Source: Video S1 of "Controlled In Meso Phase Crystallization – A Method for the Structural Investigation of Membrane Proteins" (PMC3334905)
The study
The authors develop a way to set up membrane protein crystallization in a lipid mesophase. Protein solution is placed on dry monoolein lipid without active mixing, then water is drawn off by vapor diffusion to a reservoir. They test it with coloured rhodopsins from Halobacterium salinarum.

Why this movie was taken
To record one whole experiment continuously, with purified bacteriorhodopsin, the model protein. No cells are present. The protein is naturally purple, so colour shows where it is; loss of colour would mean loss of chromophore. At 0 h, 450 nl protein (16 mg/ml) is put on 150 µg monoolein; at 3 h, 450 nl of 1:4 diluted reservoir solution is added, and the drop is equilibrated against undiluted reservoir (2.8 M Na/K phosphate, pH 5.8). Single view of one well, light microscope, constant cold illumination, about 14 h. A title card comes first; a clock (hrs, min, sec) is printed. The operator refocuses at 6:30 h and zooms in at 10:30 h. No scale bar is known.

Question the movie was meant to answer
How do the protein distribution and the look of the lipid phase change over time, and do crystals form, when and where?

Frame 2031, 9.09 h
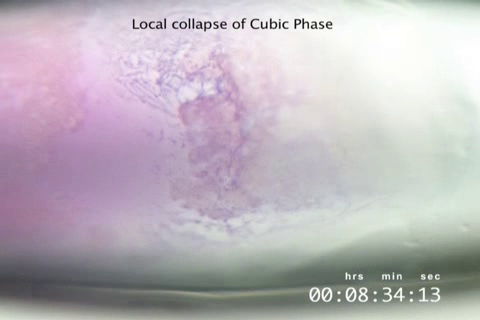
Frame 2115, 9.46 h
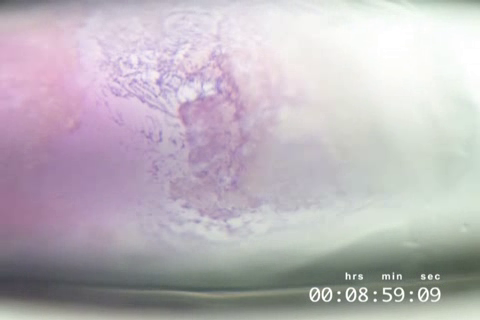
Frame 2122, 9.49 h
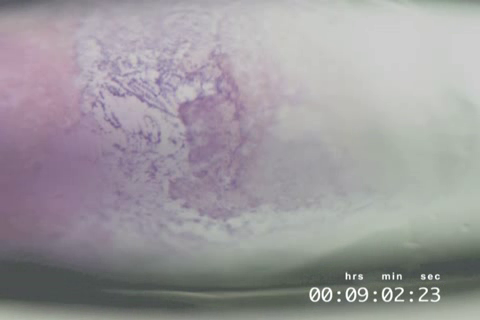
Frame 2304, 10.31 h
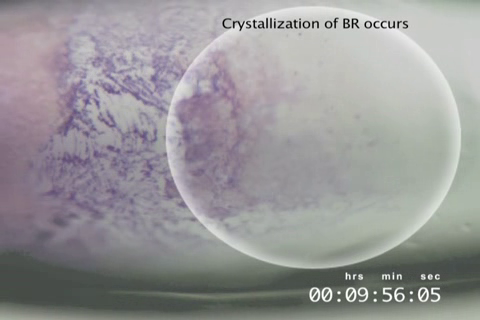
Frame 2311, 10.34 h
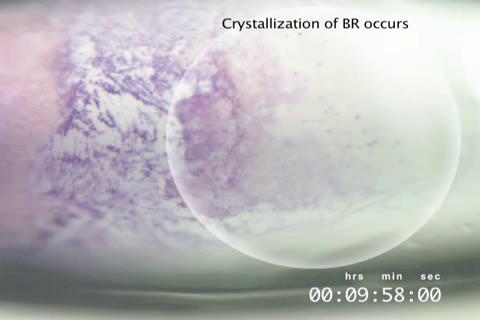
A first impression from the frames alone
Specks first appear on the lipid side soon after the fastest collapse on the pool side. Seen: no specks in the bright view at clock 8 h 59 min. The network then crosses much of the smooth pool by 9 h 02 min and fills it by about 9 h 20 min. Specks are visible on the opposite side of the contact band from about 9 h 38 min and multiply to 10 h 16 min. Inference: both may cross one dehydration or salt threshold, or collapse may expel water, detergent or free lipid that changes the neighbouring mesophase and triggers nucleation. One movie cannot separate cause from coincidence, and the edited dim interval (about 9 h 02 to 9 h 58 min) blurs the onset.

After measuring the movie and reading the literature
Crystals follow a nearby lipid-gel collapse
In the single well filmed, the purple, protein-rich side abruptly turned into a network at about 9 h, and tiny crystals became detectable on the pale side 20-60 minutes later, but the movie cannot show that the first event caused the second or that the crystals really started after it.

The causal question cannot be tested here: there is one well, one edited movie, and no local trigger or measurement of water or phase.

The well holds a purple pool of bacteriorhodopsin in swollen lipid on the left, a contact band, and pale monoolein on the right. The reader noted that specks appear on the pale side soon after the pool collapses fastest.

The visible sequence is real. Network texture creeps from the band from about 7.5-8 h, covers a third of the pool at 8.99 h, jumps to 58% by 9.05 h and then slows. Traced backwards, 0 of 22 clear specks are detectable before 9.3 h and 22 of 22 by 10.0 h; of all 48 candidates, 0 precede 9.3 h. They persist to the end. Injected dots of 3% contrast are recovered about equally in bright and dimmed frames, so the dimming does not create the order. Specks are there before the reader's 9:38 and before the legend's 'after 10 hours'.

Detectable is not nucleated. Specks that end up darker are found earlier (rho -0.74), dots under 2% are mostly missed, and growth-law extrapolations run from 8.8 to 9.5 h, on both sides of the step. True order is open.

The simplest account is the authors' own: drying acts on the whole drop, the protein- and detergent-rich part transforms first, and crystals start where protein is scarce. A second drop, Fig S4, has the same arrangement, but only as an end point.

A physical link remains possible. Gel by the band, nearly still from 8.6 h, begins to drift at the step. However, slower motion came earlier, and the window where specks form shows no consistent movement. The pale side's loss of purple cast looked like a second sign, but a further test went against it: it runs at the same rate, -0.76 per hour, before and after the step and keeps a constant ratio to the pool outside the step, as stray light would. Absence of a wave from the band argues little, since the limit is about 17 min per 100 pixels. The rim also shifts by a quarter pixel in the same decoded frame as the step, so a bump or cut may have contributed.

The source reports both events and their places, but not the fast step, the delay or a link. Local phase change leading to nucleation is an established idea. What is left is a confirmed sequence, better dated, with an untested causal suggestion. Many unedited wells, or a locally triggered collapse, would decide it.

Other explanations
1) Collapse altered the lipid side (expelled fluid, detergent or lipid, or mechanical pull) and advanced nucleation or growth, about 15%. For: gel at the band and adjoining lipid is still within about 0.2 px from 8.6 to 8.99 h, then drifts at up to 3.7 px/h from 9.02 h, beyond the rim's single 0.25 px shift; 22 of 22 specks become detectable after the step. Against: the window where specks actually form shows no consistent displacement, though its texture is too faint to track well (r about 0.6); slower leftward gel motion (0.5-0.7 px/h averaged over 8.3-9.0 h) and a displacement near 8.05 h occurred before the step. The lipid-side loss of purple cast is not independent support: it runs at -0.76/h both before (8.35-8.99 h) and after (9.2-9.9 h) the step, and its ratio to the pool's change is 0.23 and 0.22, as stray light or a shared slow process would give; during the step it is -2.1/h with a lower ratio, 0.07.
2) True nucleation before the fast step, about 15%, not excludable. If contrast grows as size squared or cubed, the six strongest specks extrapolate to 9.3-9.5 or 8.8-9.2 h, on both sides of the step. A linear fit gives dates before 9.0 h for 1 of 22 and 6 of 48 positions, mostly faint ones, so weak evidence.
3) Specks or collapse are an editing artefact, <5%. Specks persist and grow for 4 h; the step begins before the dimming. But a bump or cut at 9.02 h could have triggered or exaggerated the step; every-sixth-frame sampling cannot decide.

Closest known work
Nearest: PMC3334905 (source, opened). Same: collapse in the protein-rich part, then crystals in the pale part. Left as new: only the abrupt step at about 9.0 h, an earlier detectable onset (9.3-9.5 h rather than 10 h), and gel drift starting with the step, all in one well.
PMC3164205 (Wallace 2011, passages opened): reaction center enters monoolein unmixed and forms a gradient; proposes a detergent-driven portal lamellar layer. No collapse-then-nucleation timing in the passages read.
PMC4304740 (Caffrey 2015 review, passages opened): precipitant triggers a local phase change and separation, and the protein-rich phase nucleates. Differs: here the visible specks lie across the band from the collapsed pool.
PMC7792994 (detergent and bacteriorhodopsin in cubic phase; abstract listing only): not opened.
Seven searches listed no closer timing study.

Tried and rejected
Dimming hiding early specks: sensitivity nearly equal in bright and dim frames. Dimming creating the collapse step: the step begins one decoded frame earlier and lipid texture does not change with it. Lipid-side colour loss as a sign of coupling: it was already running at the same rate before the step and scales with the pool. A slow nucleation wave from the band: no position dependence, with wide limits. Onset as nucleation time: it tracks final contrast. Text-contaminated fixed control replaced by the left rim. First texture script failed, rerun as a check.

